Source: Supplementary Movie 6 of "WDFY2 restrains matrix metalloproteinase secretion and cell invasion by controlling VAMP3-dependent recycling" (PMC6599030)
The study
The authors use cultured human hTERT-RPE1 cells, with and without WDFY2, to ask what this protein does in endosomal sorting and recycling. VAMP3 is a v-SNARE, a vesicle protein involved in membrane fusion.

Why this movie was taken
It is an exocytosis assay comparing a wild-type cell (left, RPE1 (WT)) with a CRISPR/Cas9 WDFY2 knockout cell (right, WDFY2 (-/-)). Both were transfected with VAMP3 tagged with pHluorin, a pH-sensitive fluorophore facing the vesicle lumen. It is quenched in acidic endosomes and becomes bright when a vesicle fuses with the plasma membrane; the authors scored bright dots that appear and disappear within a few frames as fusion events. Imaging is TIRF, which shows a thin layer near the coverslip, in greyscale. Each panel has a magnified inset at upper right. One frame per second for 2 min; the printed clock is min:s. Scale bars 10 µm, insets 1 µm.

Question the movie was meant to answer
Where and how often do VAMP3-pHluorin fusion events occur at the plasma membrane in cells with and without WDFY2?

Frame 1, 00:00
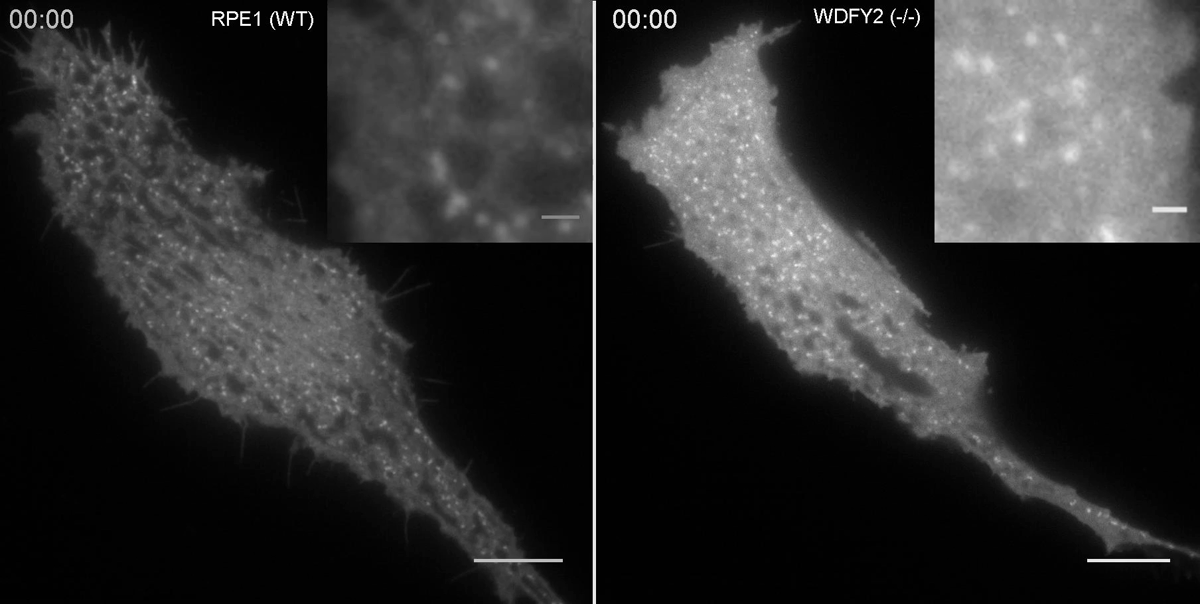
VAMP3 is a v-SNARE that rides on recycling endosomes and the carriers that bud from them. In other cell work it pairs with plasma-membrane SNAREs such as syntaxin-4 and SNAP23, returning cargo like transferrin receptor and integrins to the surface, and is then retrieved by endocytosis. WDFY2 carries a FYVE domain that binds PI3P on early endosomes, so it sits upstream, where cargo and SNAREs are sorted. The experiment asks whether losing it changes VAMP3 delivery. The lumenal pHluorin is dark in acidic carriers and lights up when fusion exposes it to the neutral medium.

Both cells already hold a standing surface pool of VAMP3, seen as diffuse signal that outlines the ventral membrane, including the wild-type cell's thin protrusions and the knockout's tapering tail. Dark patches are probably places where the membrane arches away from the coverslip, beyond TIRF reach. Many puncta sit across both ventral surfaces, but one frame cannot make them fusion events: some may be VAMP3 clustered for endocytosis, or in vesicles not yet acidified. Only spots that appear and vanish within seconds will count. The knockout's brighter membrane could reflect more delivery, slower retrieval, or simply higher transfected expression or display scaling.

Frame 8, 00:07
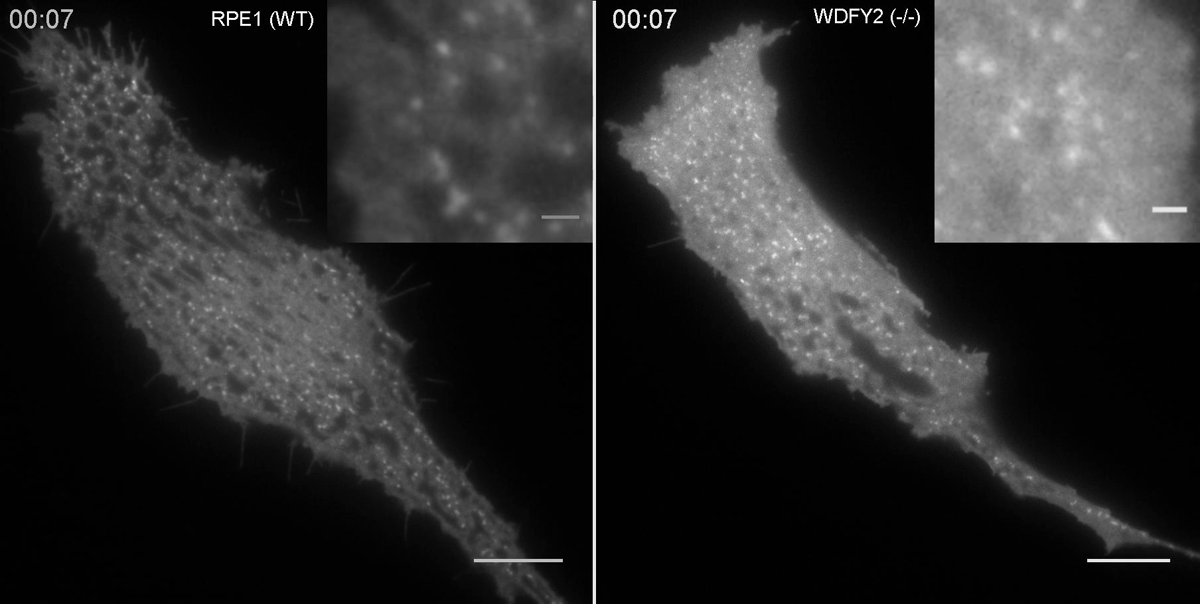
Both cells deliver VAMP3 to their surface in this interval, so carriers can still dock and fuse without WDFY2. In the knockout inset, a spot far brighter than its surroundings is present at 00:04, where only a dim punctum lay at 00:02. As it fades it also widens, from about half a micrometre to nearly one by 00:07. That fits an acidic carrier opening to neutral medium, unquenching its pHluorin, and VAMP3 then spreading in the plasma membrane. A second, smaller flash at 00:06, beside a persistent elongated spot, is gone a second later and is a likely fusion too.

The wild-type cell gives an equally clear flash at 00:04, outside its inset, in the broad middle of the cell. It falls to about a third by 00:06 without widening, so some VAMP3 probably stays clustered where it arrived, or the carrier only partly empties. Inside the wild-type inset, one upper spot brightens abruptly by 00:01 and another lights up by 00:03, but both last for seconds. They could be fusions whose VAMP3 stays clustered, or incompletely acidified vesicles arriving at the membrane. Most other puncta in both cells hold their places, which suits stable clusters or endocytic sites. So few events cannot establish a difference in rate.

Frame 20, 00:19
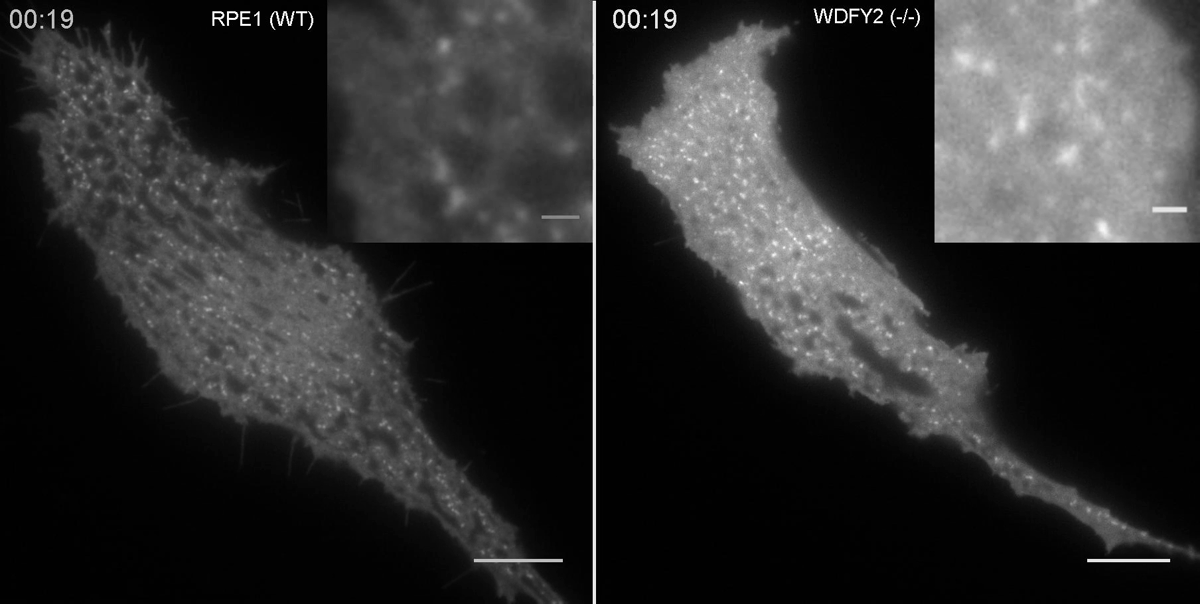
The knockout cell keeps VAMP3 moving at its surface here, but its inset shows nothing as clear as the 00:04 flash. There, a spot brightens near the upper cluster at 00:17, where little stood out at 00:15, and is no longer distinct at 00:19. That timing fits a small fusion, though it is only modestly brighter than its neighbours, so I would call it a candidate. Outside the inset, in the broad end opposite the tail, a bright spot comes up at 00:19 from bare membrane; whether it vanishes is still open. In the inset, VAMP3 signal forms short streaks and a faint curved line at 00:17 to 00:19. These may be tubular carriers that are not fully acidified, or neighbouring clusters shifting together; visible pHluorin alone does not show that they have fused.

The wild-type inset shows no new flash. The upper spot that came on at 00:01 is still bright, so it behaves like a lasting cluster or endosome. The spot at the left that came on at 00:03 goes out within about a second after 00:11, having dipped at 00:08. Such blinking fits a vesicle moving in depth or acidifying better than slow dispersal. Another punctum beside the upper spot fades gradually. Both cells largely keep their outlines, so the changes are in local VAMP3 traffic.

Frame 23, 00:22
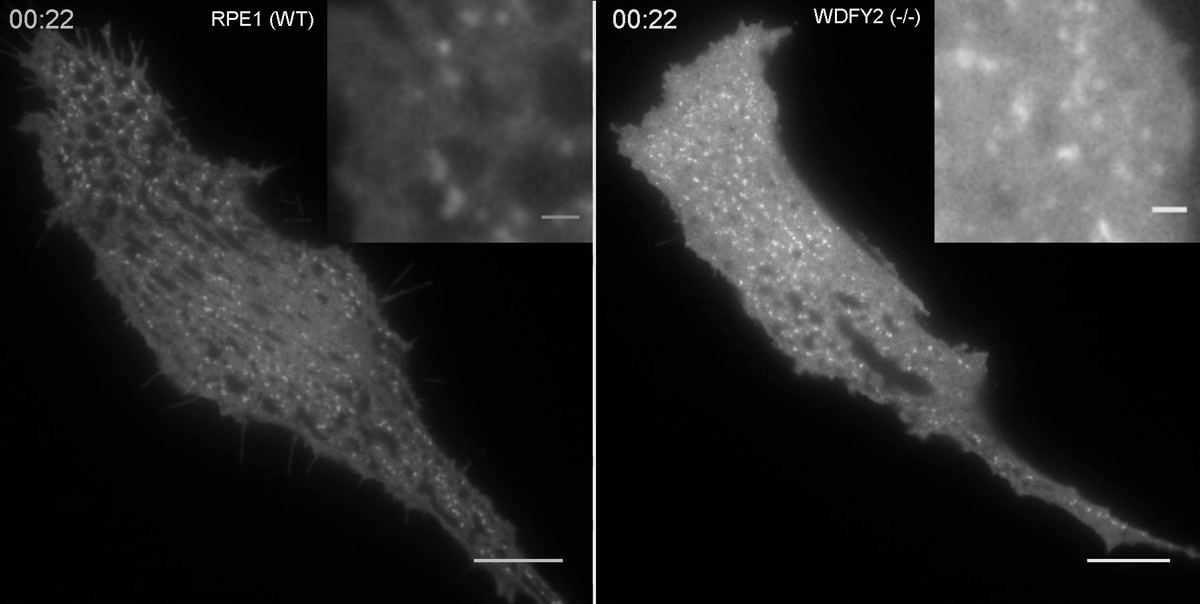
The knockout cell probably fuses VAMP3 carriers outside its inset in these seconds. In the broad end opposite the tail, the spot that came up at 00:19 is gone by 00:20, and nearby a second one appears at 00:20 beside a neighbouring punctum and is gone by 00:21, while that neighbour persists. Such one-second flashes meet the test better than anything in the inset, although a vesicle crossing the TIRF layer would look alike.

In the inset, what continues is slower rearrangement. The central cluster becomes somewhat brighter and more compact at 00:21, then dimmer and flatter at 00:22. Because it was there beforehand and never vanishes, I would not score it as a fusion. The elongated cluster beside it loses its sharp bright end by 00:22, probably as VAMP3 disperses or the structure shifts. The faint curved line seen at 00:19 has broken into separate patches by 00:21, so it was either a tubule that moved or fragmented, or neighbouring clusters briefly lined up.

The wild-type inset puncta largely hold their places. Elsewhere in that cell a modest spot comes up at 00:22, too recent to judge. A small inset can therefore stay quiet while the cell around it delivers VAMP3.

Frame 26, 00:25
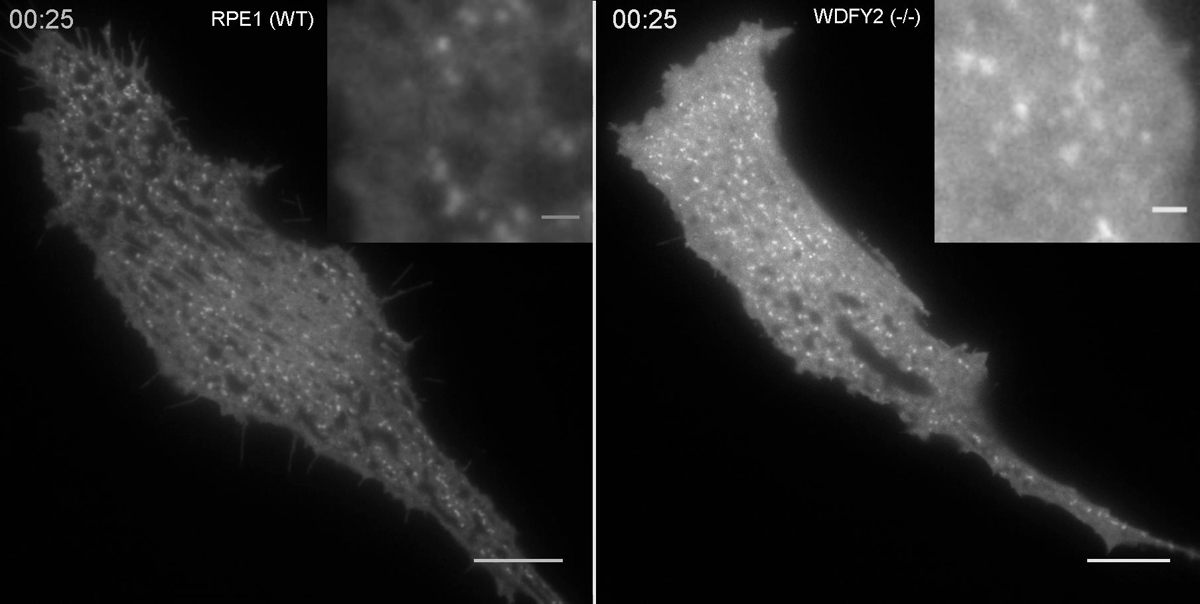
Neither cell shows a clear VAMP3 fusion here, but the knockout's central cluster keeps changing shape in a way that says something about what it is. It lies flat at 00:22, stretches roughly at right angles by 00:23, then is compact again and dimmer at 00:24 to 00:25. Reorientation within a second is faster than I would expect of a fixed endocytic patch. It is probably a short tubule or a few neighbouring vesicles, incompletely acidified and shifting beside the membrane, though VAMP3 redistributing among adjacent clusters would look similar. The slow dimming could be acidification, dispersal or movement deeper.

The elongated cluster beside it gathers into a compact spot from 00:23 onward, so my earlier suggestion that its VAMP3 was dispersing now looks less likely than simple rearrangement. Wild-type puncta mostly stay put, again without a flash. Persistent, mobile VAMP3 structures like the knockout's would inflate a fusion count if scored on brightness alone.

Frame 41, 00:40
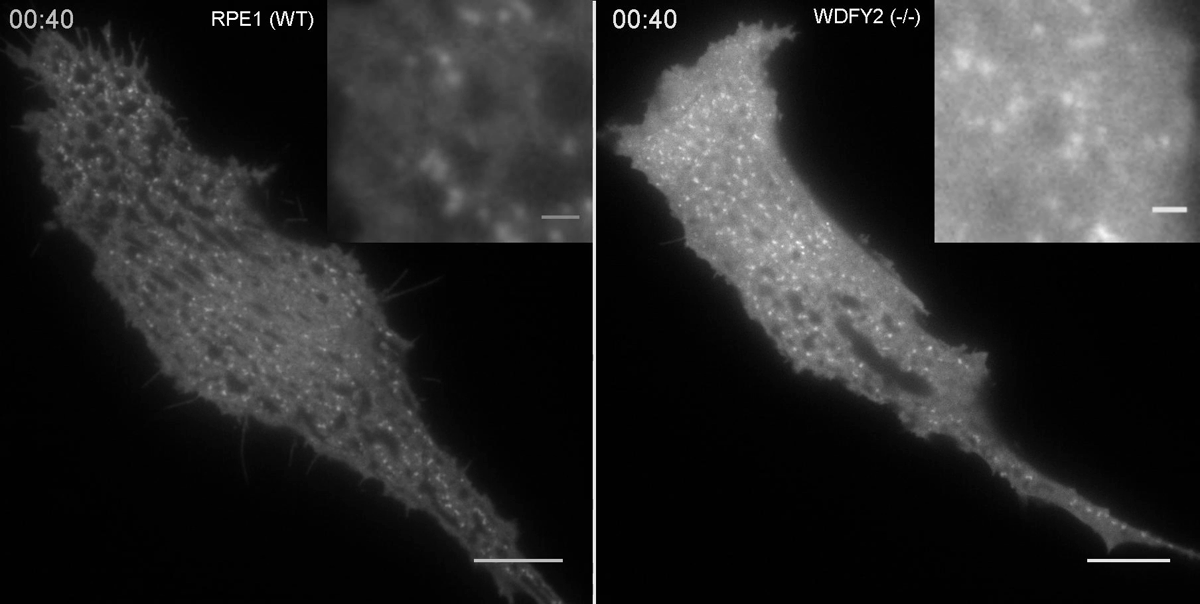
The knockout cell fuses another VAMP3 carrier in its inset: at 00:27 an intense spot appears beside the central cluster, where the membrane was bare at 00:26. It is about half as bright at 00:28 and nearly gone by 00:30, the same rise and decay as at 00:04. At 00:33 the compact spot that formed from the elongated cluster also flares for one second and drops back at 00:34. A carrier may have fused onto that cluster, but VAMP3 was already there, so it ranks lower. After it the cluster gives way to several dimmer spots by 00:38 to 00:40, probably as vesicles separate or VAMP3 disperses. The central cluster persists throughout while changing its outline, so it suits endocytic sites or incompletely acidified endosomes. A faint second spot joins a persistent one near the edge by 00:38 and is still there at 00:40, more like a vesicle arriving than a fusion.

The wild-type inset shows no flash: its upper punctum becomes a small group and its lower cluster broadens, so slow VAMP3 remodelling does not require loss of WDFY2. Outside the inset the wild-type cell does flash, for example at 00:27 near the tail side and at 00:34 in the cell body, each gone a second later. Carriers fuse in both cells.

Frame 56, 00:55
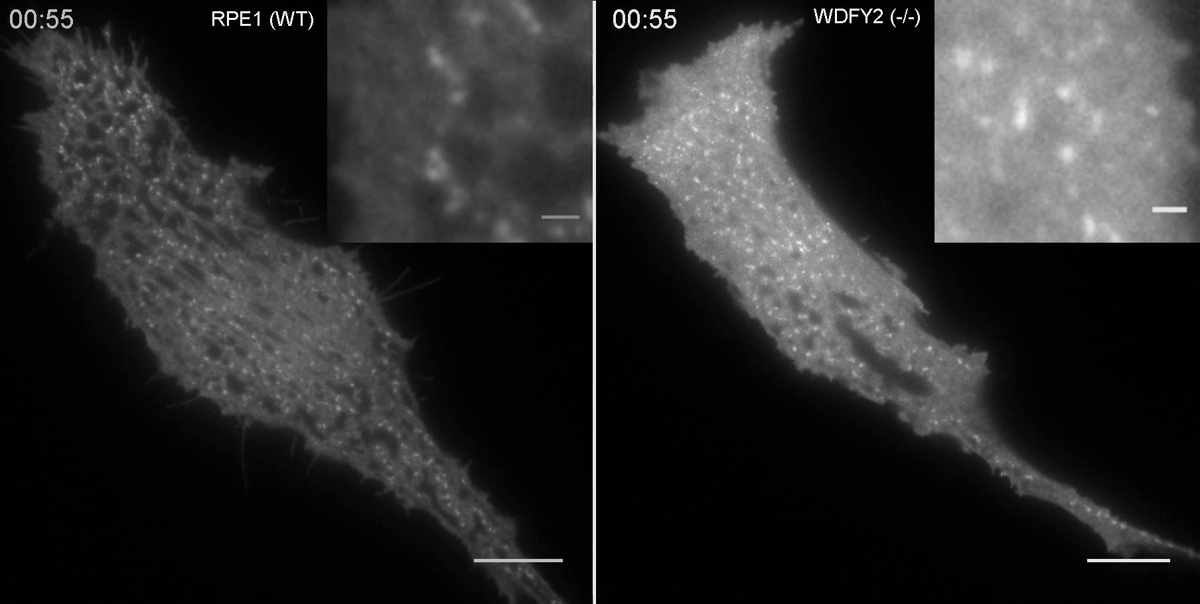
The wild-type cell moves a VAMP3-bearing carrier through its inset. A short streak appears between the two clusters at 00:49 and travels toward the upper group at about 0.6 micrometres per second until 00:52, then slows and ends just below that group by 00:55. That speed is in the range of motor-driven transport in other cells. The carrier shines while it moves, so it is probably not fully acidified, a reminder that visible VAMP3-pHluorin need not have fused.

The knockout cell concentrates VAMP3 into two conspicuous spots in its inset, and neither yet meets the fusion test. The left one is a loose, dim group at 00:50, brightens by 00:51 and is a bright, elongated spot at 00:54 that lies at right angles to that by 00:55. A carrier may have fused there, but the reorientation suits a short tubule or shifting neighbours better. The central spot forms more slowly: the earlier central cluster loses its shape by 00:45, a small punctum is visible from 00:48, and it is compact and bright by 00:55, which suits gathering VAMP3. The knockout's better fusion candidate lies just tailward of the inset, a spot at 00:41 that is mostly gone a second later.

The wild-type lower cluster persists, while its upper group lengthens into a chain.

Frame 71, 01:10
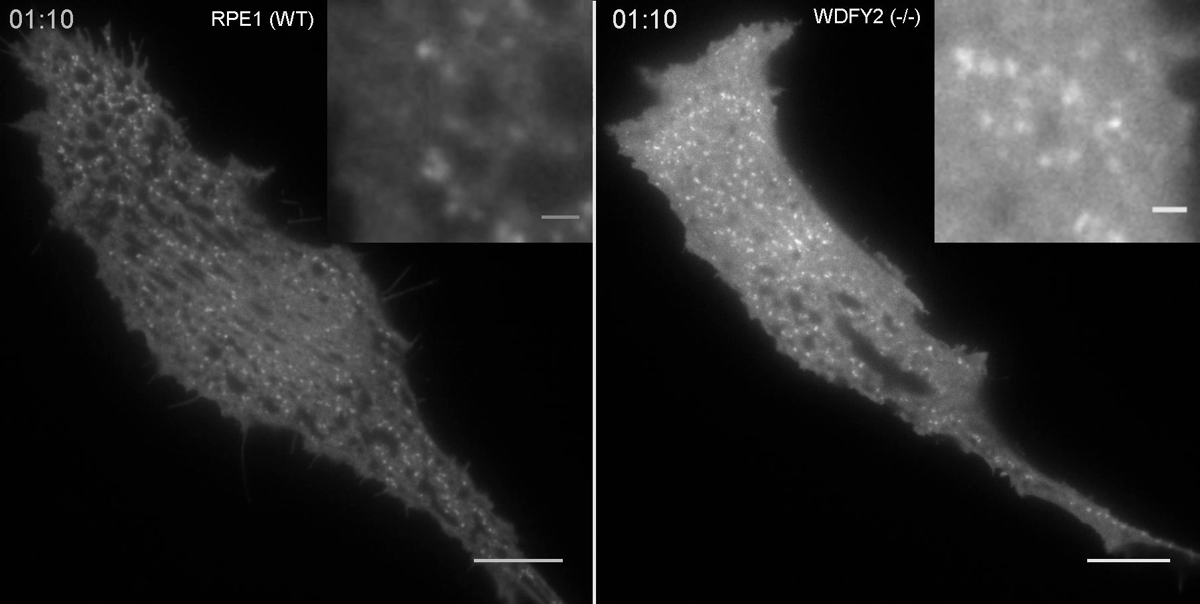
Both cells probably fuse VAMP3 carriers here. In the knockout inset, a compact bright spot at 01:05, on the side nearer the cell edge, has no counterpart at 01:02, halves by 01:06 and is only a faint patch by 01:07 to 01:08. This fits sudden pHluorin unquenching, though a vesicle briefly entering the TIRF layer remains possible. A weaker spot near the edge at 01:00, gone by 01:02, is a lesser candidate. The neighbour just above the 01:05 flash came on at 01:03 and is still bright at 01:10, so it does not yet qualify.

The two spots left open at 00:55 both dim by 00:58. By 01:00 the central one is gone and the left has become a dim pair, which allows fusion at the left spot, although separating clusters still fit.

The wild-type cell gives its clearest flash outside the inset, near its margin toward the tail. An intense spot appears at 01:01 on bare membrane and fades by half each second or so to 01:04 without widening, as if VAMP3 left the site and joined the diffuse pool, or the carrier reacidified. In the inset, the lower cluster persists, and the upper chain condenses, loosens around 01:04 to 01:07, then condenses again to one punctum. A count from the insets alone would have missed this wild-type event.

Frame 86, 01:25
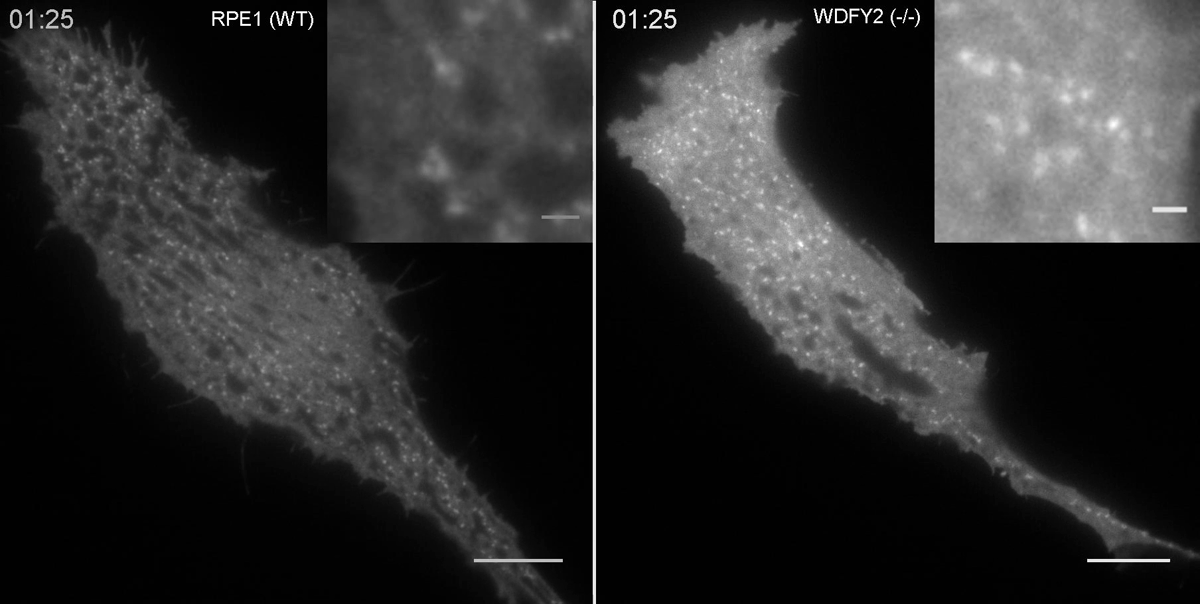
The knockout cell mostly remodels VAMP3 already visible at or near its surface, with two modest fusion candidates in its inset and nothing as strong as the 01:05 flash. The bright neighbour left open at 01:10 is still there at 01:25, dimming briefly around 01:13 and again around 01:22 to 01:23, so it fails the fusion test; a lasting VAMP3 cluster, an endocytic site or a lingering, incompletely acidified endosome fits better.

Just below it, near the site of the 01:05 flash, a spot stands out at 01:20 that was not distinct at 01:18; it weakens by 01:22 and is gone by 01:25. This could be a small carrier fusing, perhaps at a favoured site, although a vesicle passing through the TIRF layer would look similar. The group above the central dark patch also swells at 01:15 and is reduced to small spots by 01:18. Because VAMP3 was already there, clustering then separation is as plausible as fusion.

The wild-type upper punctum doubles its brightness within a second at 01:16, stretches into a short streak by 01:18 and stays bright, so VAMP3 was added or moved closer, but it did not clear. Near a dark patch at the inset's far side a new spot also comes up at 01:23, peaks at 01:24 and is a pair by 01:25. Both are abrupt enough for fusion, yet neither disappears.

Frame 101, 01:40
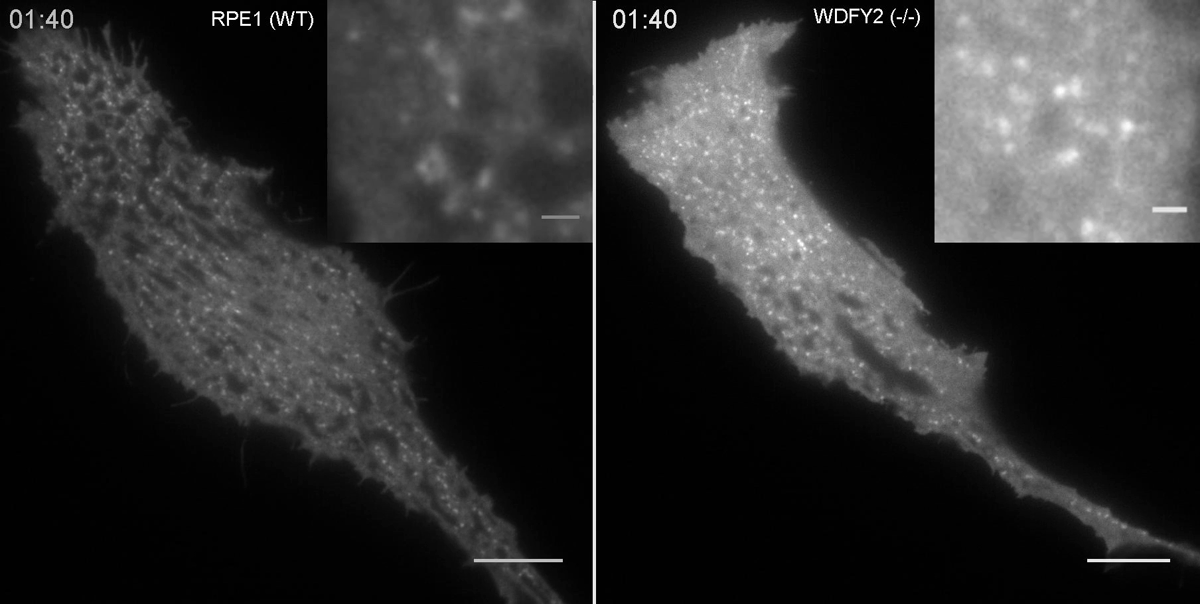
Both cells probably fuse VAMP3 carriers here, mostly outside their insets. In the wild-type cell body, a spot flares beside a standing punctum at 01:30, is less than half as bright at 01:31 and is gone by 01:32. In its inset, the lower cluster flares for one second at 01:33 and returns to its former level, as if a carrier fused onto a site already rich in VAMP3; movement in depth could mimic that. In the knockout, one-second flashes come just tailward of the inset at 01:36 and, as the interval ends, in the cell body at 01:40.

The knockout inset is less decisive. One member of the pair above the central dark patch gathers from 01:26, is brightest and roundest around 01:28, dips at 01:32 and is bright again from 01:33 to 01:40. Its slow onset and return suit clustering or depth changes better than fusion. The long-lived spot nearer the cell edge persists. By 01:38 to 01:40 faint thin extensions run from it, perhaps recycling tubules not fully acidified, or small vesicles lined up. Below the dark patch, a diffuse group condenses into an elongated spot over about ten seconds, too gradual for a single fusion.

The wild-type lower cluster also opens towards a ring, and a spot beside it, present from about 01:27, remains at 01:40.

